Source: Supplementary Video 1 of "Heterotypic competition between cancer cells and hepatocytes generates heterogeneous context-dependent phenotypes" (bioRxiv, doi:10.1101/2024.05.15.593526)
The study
The authors grow the mouse hepatocyte line AML12 together with cancer cell lines from other tissues, in 2D, in 3D and in mouse liver, and ask what happens to the hepatocytes.

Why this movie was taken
To follow live how the two cell populations interact in 3D, as spheroids on top of Matrigel. AML12 cells express EGFP (green); the partner cells express TdTomato (red). Three panels: green, red, merge, with cell names printed on them. The first frame shows the control, AML12 with AML12; the last shows AML12 with Pan02 (mouse pancreatic adenocarcinoma). The file appears to join several clips with different murine partners; their order in between is not known, so read the label in each clip. Maximum intensity projections from a confocal microscope, one image every 30 min for about 42 h, starting 3 days after seeding. No clock or scale bar is visible in the two frames seen.

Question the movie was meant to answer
How do AML12 cells and their partner cells behave together in 3D over time, and does this depend on the partner?

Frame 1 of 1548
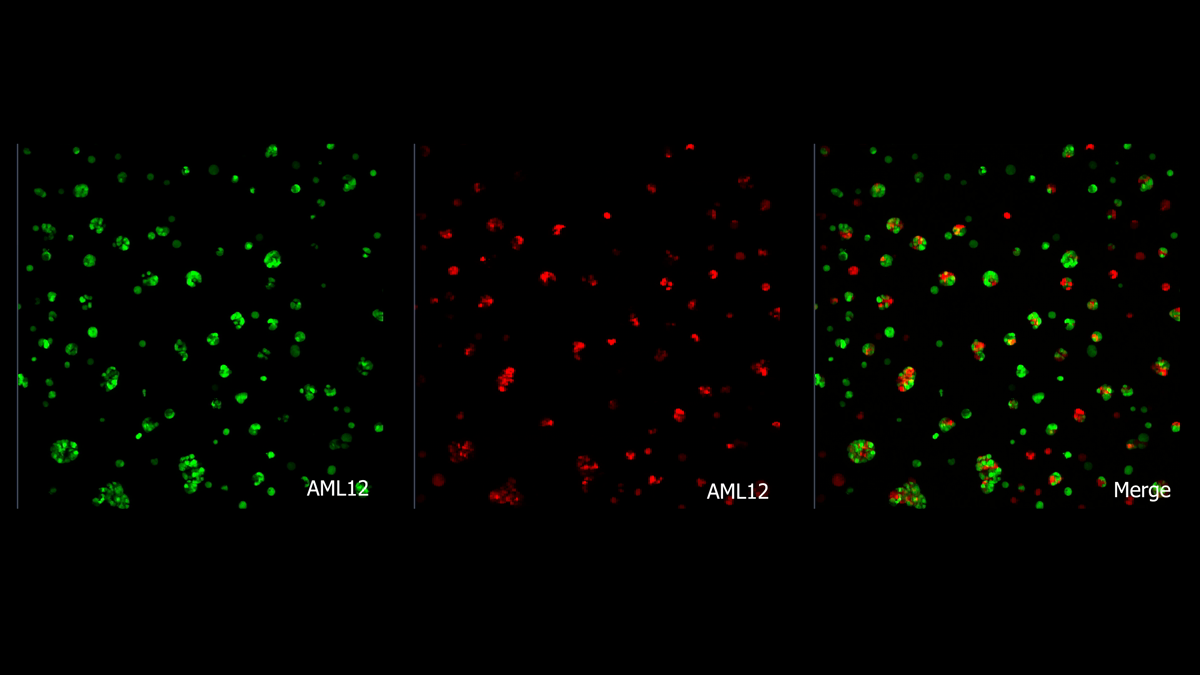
AML12 cells are immortalised mouse hepatocytes that keep an epithelial habit: on Matrigel, a gel rich in laminin and collagen IV, such cells hold to one another through cadherin junctions and round up into compact clusters instead of spreading. This first clip is the control, in which EGFP-AML12 cells share the gel with TdTomato-AML12 cells, so the two populations should differ in little beyond their label. It sets the baseline for cell competition, in which one population displaces or eliminates a neighbour that would survive among its own kind. The later clips replace the TdTomato partner with cells such as Pan02, and the test is whether the hepatocytes keep their place.

Three days after seeding, the control cells have already built many separate, mostly rounded spheroids, with a few larger, lobed ones that probably arose by fusion or from bigger starting aggregates. Most larger spheroids contain both labels in interlocking patches, with neither population consistently at the core or rim, so the two adhere without obvious sorting. The patches could be small clones or chance groupings at aggregation. Many small bodies carry EGFP alone, and EGFP cells occupy more area overall; one frame cannot say whether that reflects seeding, labelling or growth. Mixed-looking pixels probably come from projecting overlapping cells.

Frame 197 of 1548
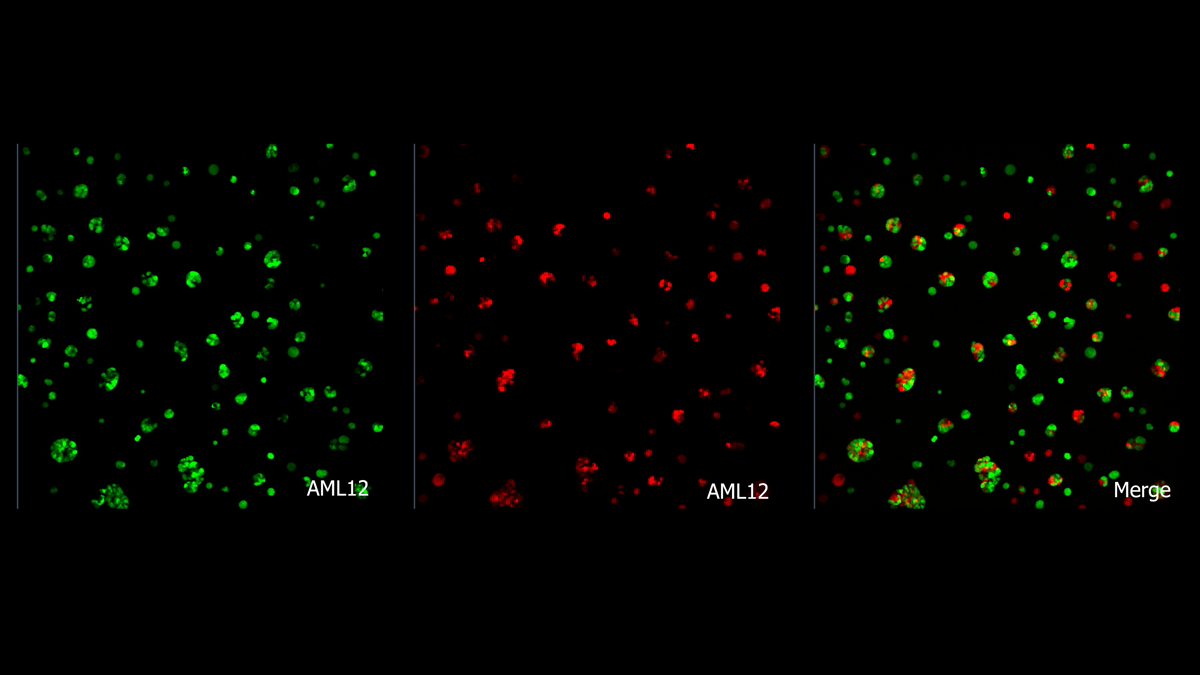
The control system is holding a steady state: EGFP-AML12 and TdTomato-AML12 cells stay together in the same spheroids, and neither population displaces the other. Nearly every spheroid keeps its place and its mixture of labels, with no clear sorting or widespread loss of either label. The area carrying each label rises by less than a tenth, so both populations persist side by side. This fits equally matched cells whose junctions and matrix anchorage keep them in place, although slow, balanced division and death could go unnoticed at this scale.

The larger clusters remain multicellular, and the patches inside them shift only a little, probably through slow local rearrangement. The clearest movement is by a small EGFP-only body, which sets off about midway, becomes elongated and drifts steadily toward a mixed neighbour, leaving only a narrow gap. Its cells may be pulling on the gel or migrating, since nearby spheroids do not drift with it. Isolated single-label bodies also brighten gradually without any tumour cells present, so brightness alone is a poor guide to cell number in this system.

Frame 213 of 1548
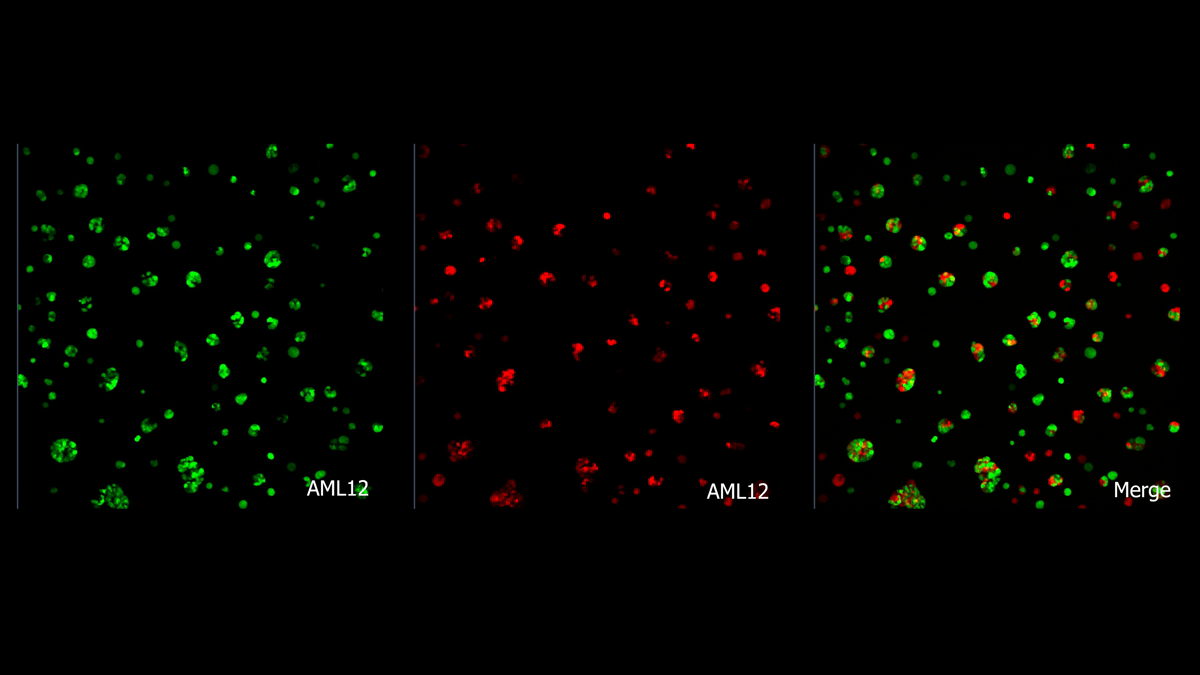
The control AML12 spheroids barely change over this interval. EGFP and TdTomato cells keep their places within shared spheroids, and the patches of each label keep nearly the same outlines, so the cells are not swapping neighbours fast enough to show here, probably because cadherin junctions hold them to one another. The exception is the drifting EGFP-only body, which closes its last narrow gap and comes to lie against its mixed neighbour, rounding up as it does so. Hepatocytes can therefore join an existing spheroid without any cancer cell pulling on them, although one frame of contact does not show adhesion.

Neither label drops out of any spheroid I can follow. If both reporters are free in the cytoplasm, as is usual, a cell that ruptured should lose its signal quickly, so this argues against a burst of lysis in either population. The interval probably covers about three hours, too short to exclude slow division or death. It extends the baseline of coexistence without testing it further.

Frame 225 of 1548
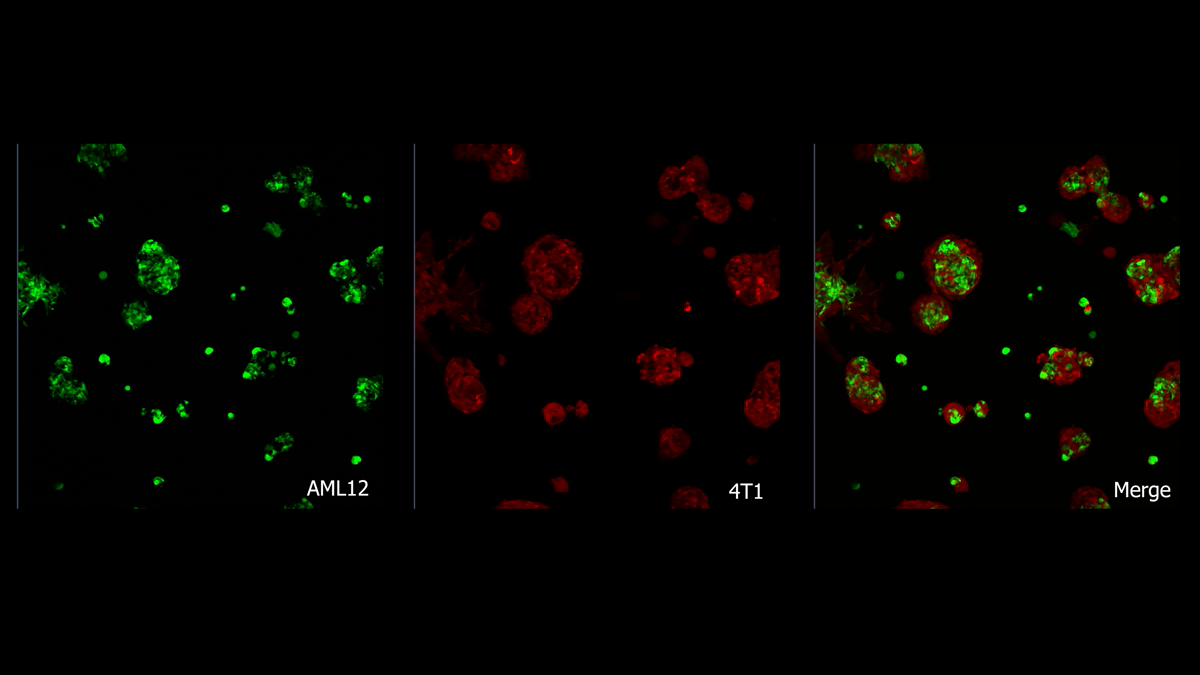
The movie has moved to a different culture, EGFP-AML12 with TdTomato-4T1, a mouse mammary carcinoma line, so the contrast with the control is between partners and not a change over time. Here the populations have already arranged themselves unequally. In many mixed spheroids 4T1 cells form a continuous outer rim, while AML12 cells lie mostly inside it as irregular, often stretched patches. The control spheroids had no consistent rim.

Weaker cohesion among 4T1 cells, stronger attachment to matrix, or faster growth around the hepatocytes could each produce this. The mixed spheroids look larger than in the control, which would fit 4T1 proliferation if magnification is unchanged. At the field edge, one cluster sends 4T1 strands outward and its AML12 cells are drawn out too, probably reflecting invasion or spreading on the gel.

Small AML12-only bodies remain compact and bright, an internal comparison for hepatocytes without 4T1 contact. AML12 loss cannot be judged from this single time point.

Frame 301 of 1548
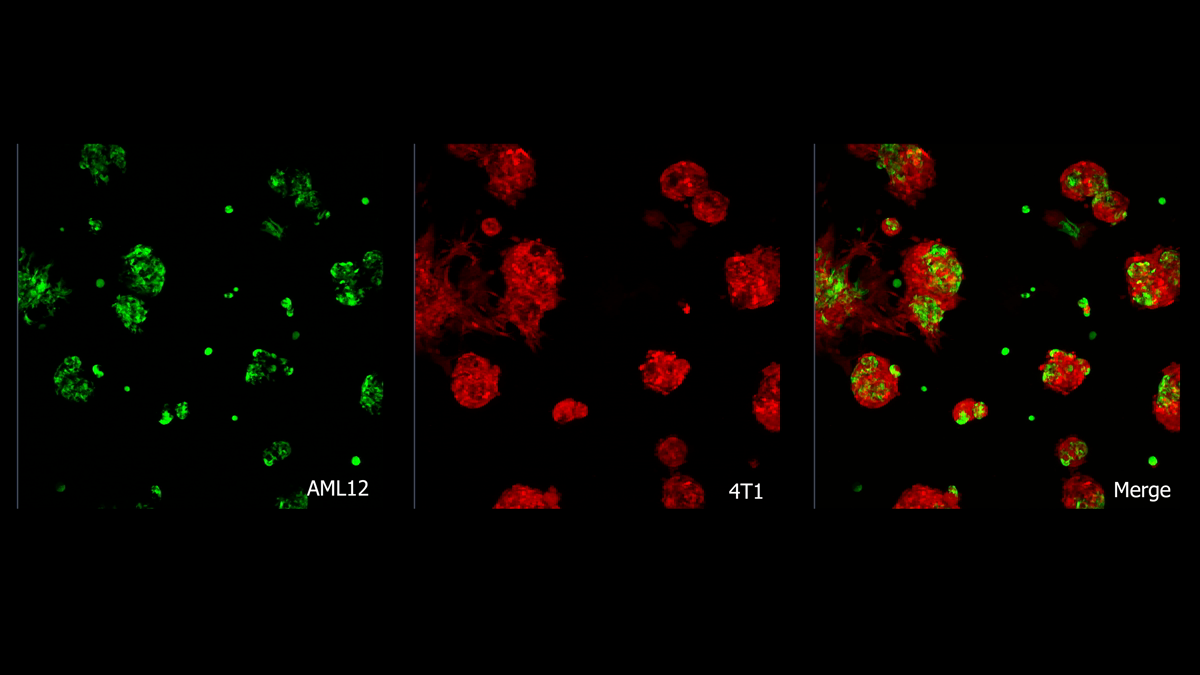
The 4T1 cells are turning separate spheroids into a connected, invasive mass and carrying the hepatocytes along. Two touching mixed spheroids broaden their contact and lose much of the constriction between them, and 4T1 cells then push pointed projections from the smaller one. Strands from the spreading cluster at the field edge extend toward this pair and appear to bridge the gap by the end. A smaller pair also draws together, and a small AML12-bearing body joins the side of a nearby spheroid. Motile 4T1 cells probably pull on shared matrix and on each other, which the mostly stationary control spheroids did not do.

TdTomato signal brightens broadly, fastest early, and fills in over spheroid interiors. Growth, more reporter, or an imaging change could contribute, so it does not measure 4T1 expansion. AML12 cells are not visibly lost: in the largest spheroid their patches hold their area while the 4T1 area around them widens by about a quarter. The same is true of the hepatocytes in the smaller spheroid beneath it. So 4T1 expansion, more than hepatocyte decline, changes the proportions here. Most isolated AML12 bodies stay compact and bright.

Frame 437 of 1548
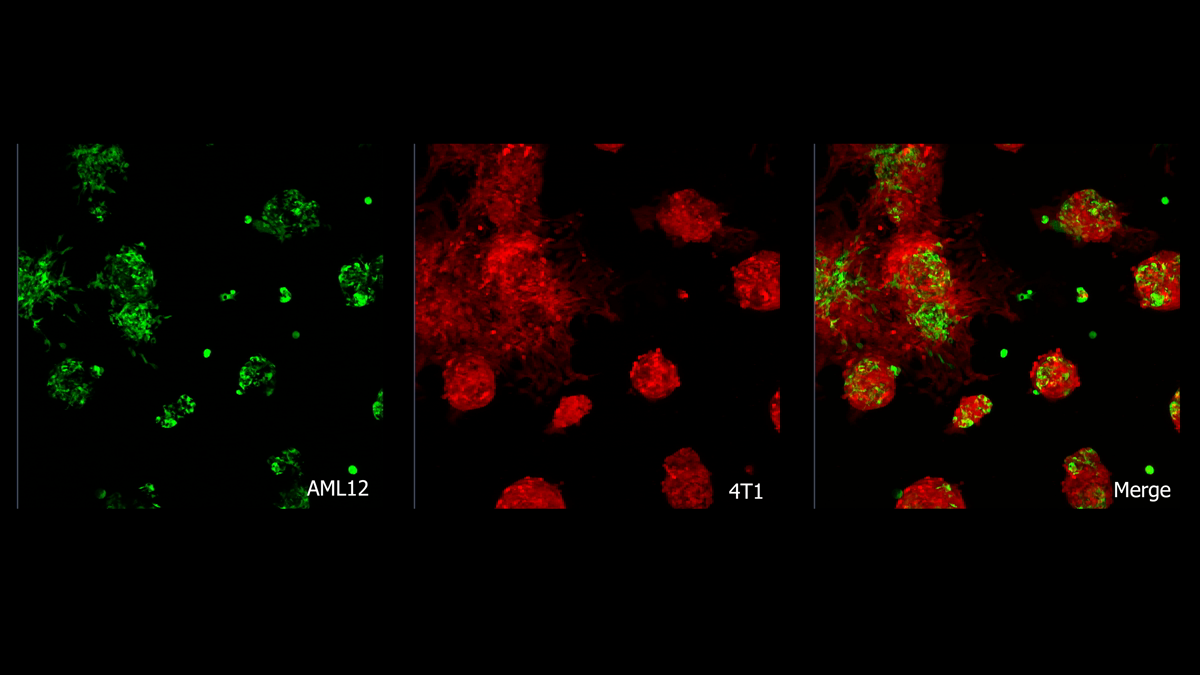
The 4T1 cells now invade as a spreading sheet. From the fused mass they fan outward as elongated cells, advancing steadily with a few apparently detached cells ahead, and engulf a small spheroid on the way to joining the large one beyond it. Several separate spheroids stay compact, so spreading is local; perhaps those cells have reached a stiffer or thinner part of the gel. Elsewhere three touching pairs fuse into single spheroids, and one of the fused pairs later puts out a 4T1 fringe.

AML12 cells mostly stay where their original spheroids stood, but patches in the invasive mass loosen into scattered, elongated cells at their margins. That suggests 4T1 cells are intercalating between them and weakening hepatocyte contacts, or dragging them. The AML12 patches there cover more area while their brightest parts dim slightly, as expected of cells spreading apart and not of cells being lost. Tiny AML12-only bodies are being gathered in: several drift onto neighbouring 4T1 spheroids and stay visible at the surface, and another is overrun by the sheet. By the end few hepatocytes remain outside 4T1 contact, so this interval shows capture and dispersal of AML12 cells, with no sign of net elimination.

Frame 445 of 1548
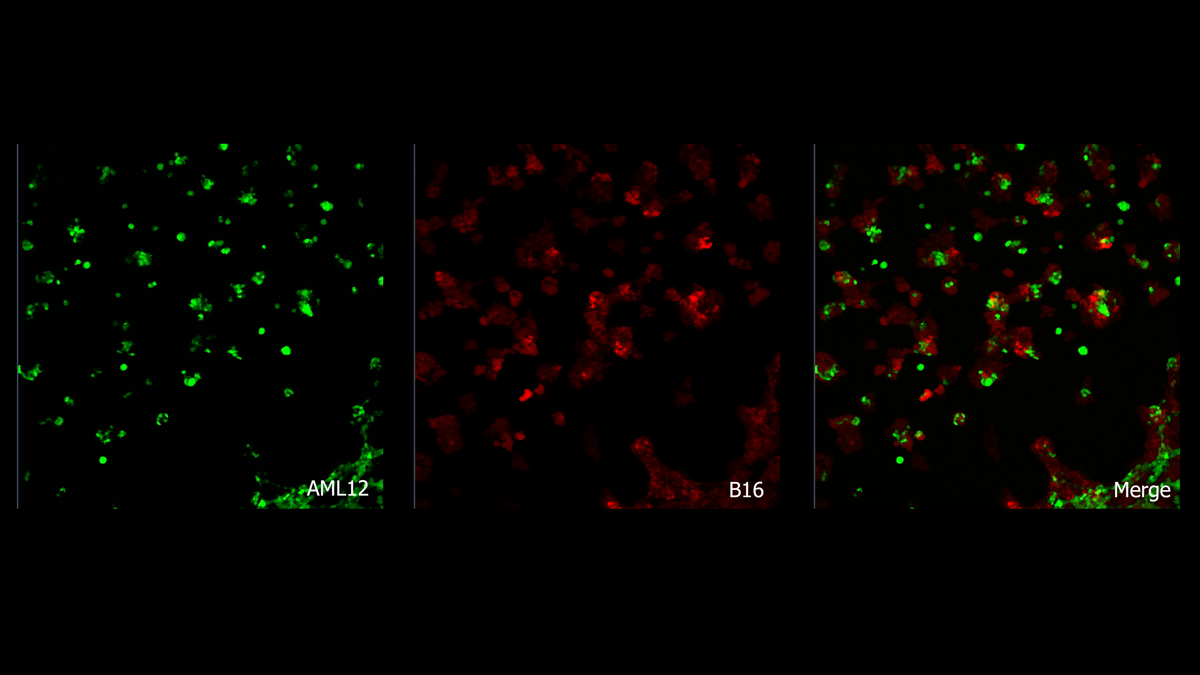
The culture is now EGFP-AML12 with TdTomato-B16, a mouse melanoma line, so this is a new partner at its starting point and not a later stage of the 4T1 culture. B16 cells have formed many small, irregular aggregates, some linked in chains, instead of large smooth spheroids. Melanoma cells come from the neural crest lineage and often have little E-cadherin, so weak cohesion among themselves and with hepatocytes is a plausible cause.

AML12 cells form compact clumps, often to one side of a B16 aggregate, with some small ones apparently inside; the 4T1-like continuous rim is not general. This suggests partial segregation. Many AML12-only bodies remain round and bright. At one corner, both populations share a continuous, branching mass in which AML12 cells are spread out, probably on a different stretch of matrix. TdTomato varies widely between B16 cells, so dim signal need not mean few cells. AML12 loss cannot yet be judged.

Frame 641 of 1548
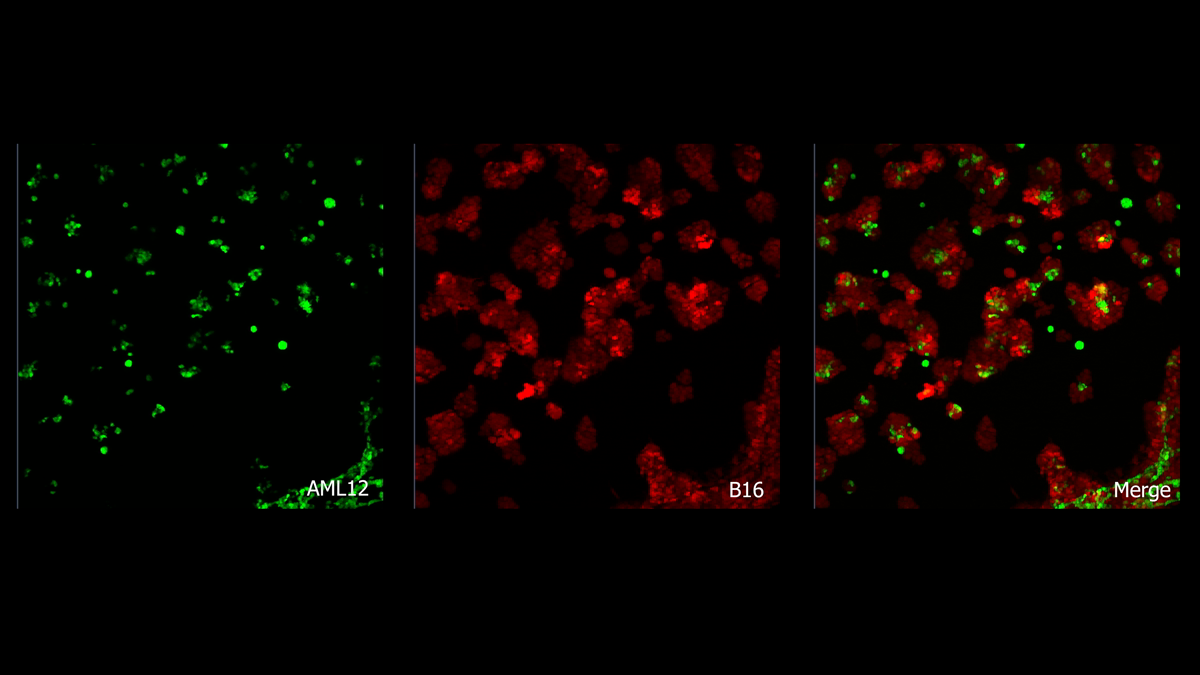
The B16 cells are expanding where they sit, and their aggregates run into one another. Outlines widen steadily and gaps close: a small aggregate beneath a larger one joins it, and linked chains thicken into continuous masses. A dim B16-only aggregate also enlarges in place, which points to proliferation more than to recruitment of neighbours. TdTomato brightens quickest early on, so reporter or imaging changes may exaggerate growth then, but later widening continues without it. Unlike 4T1, these cells send out no invasive sheet. They stay together as the aggregates round out, which weakens my suggestion of poor B16 cohesion.

AML12 cells do not expand with them. Their clumps mostly keep position but become smaller, dimmer or more fragmented as B16 surrounds them, and in the corner mass they thin into narrower strands. Several isolated AML12 bodies stay round and bright, so B16 contact may be contributing. Crowding, compression, death or masking by overlying B16 cells could each explain this; no individual death can be resolved.

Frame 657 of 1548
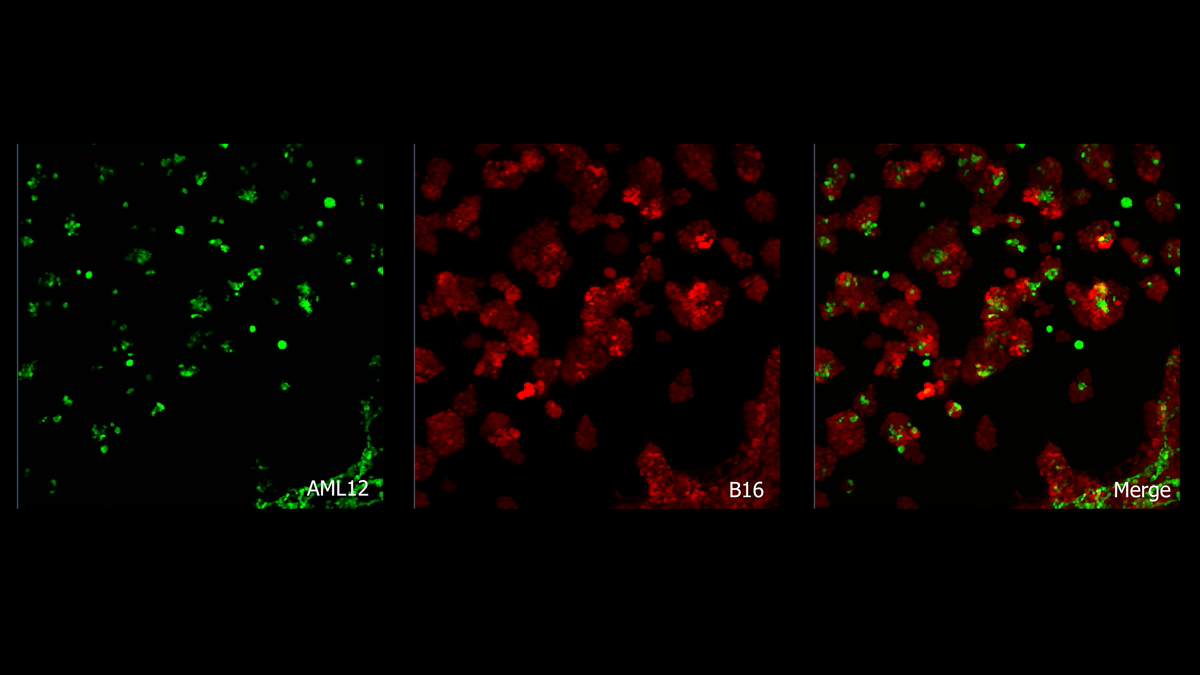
The B16 and AML12 populations show no clear change over this interval, which probably spans only a few half-hourly images. B16 aggregates keep their outlines, contacts and uneven TdTomato brightness, and none visibly fuses or sends out invading cells. The joined chains remain joined, so these mergers look stable and not like passing contacts, with B16 cells probably adhering to one another.

AML12 fragments inside and beside the B16 aggregates also persist in place, including the patch held within a small mixed body and the strands in the corner mass. The earlier shrinkage and dimming therefore does not continue as a rapid wave of hepatocyte loss. It fits a slow process, such as gradual crowding, occasional death or progressive covering by B16 cells, that is too gradual to register here. Isolated AML12 bodies stay round and bright, but over so short a time this adds little to the comparison with hepatocytes in B16 contact.

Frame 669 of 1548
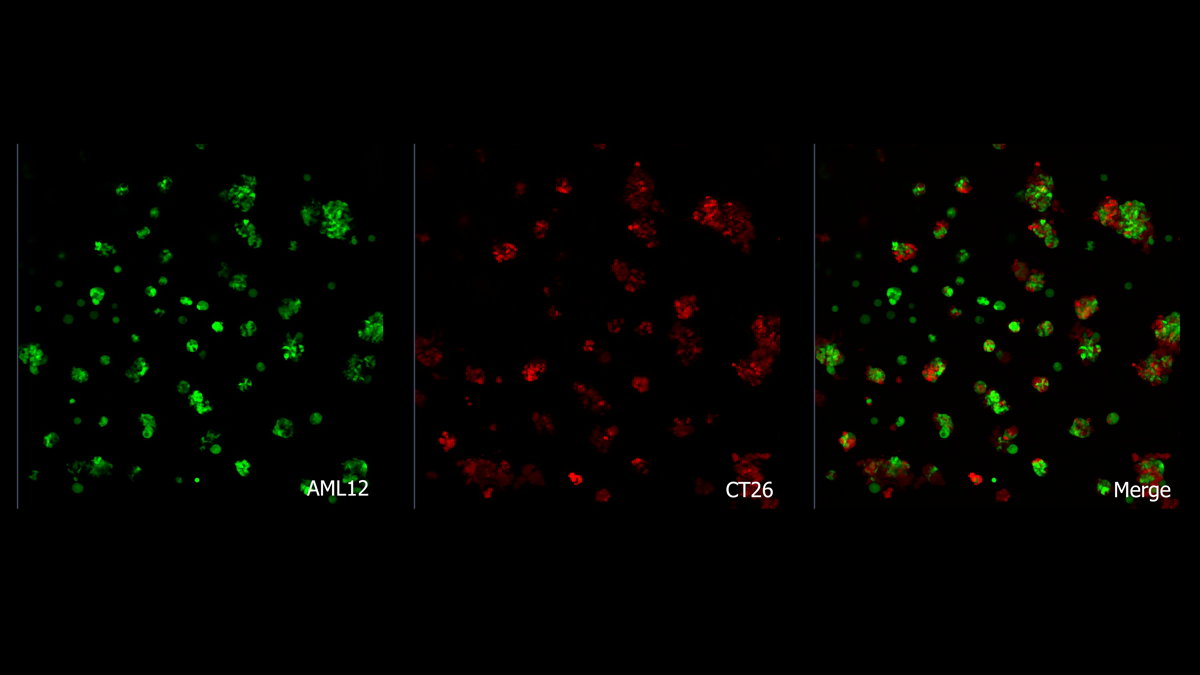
The culture is now EGFP-AML12 with TdTomato-CT26, a mouse colon carcinoma line, so the smaller tumour-cell area reflects a new partner at its starting point and not a loss of B16 cells. AML12 cells hold their ground here: they form many small, compact spheroids, several without visible CT26 signal, and cover at least as much area as their partner.

CT26 cells mostly share spheroids with AML12, as interlocking patches or as a cap on one side. Gaps in the TdTomato signal are often occupied by AML12 cells, so the two populations adhere closely. They form no general rim like that of 4T1 cells, and the mixture looks closer to the control. In a few larger clusters, CT26 cells extend beyond the AML12 patches as looser lobes, perhaps an early sign of faster growth or weaker cohesion.

Seeding ratio, slower CT26 growth or less time in contact could explain this balance. Whether it lasts depends on later frames.

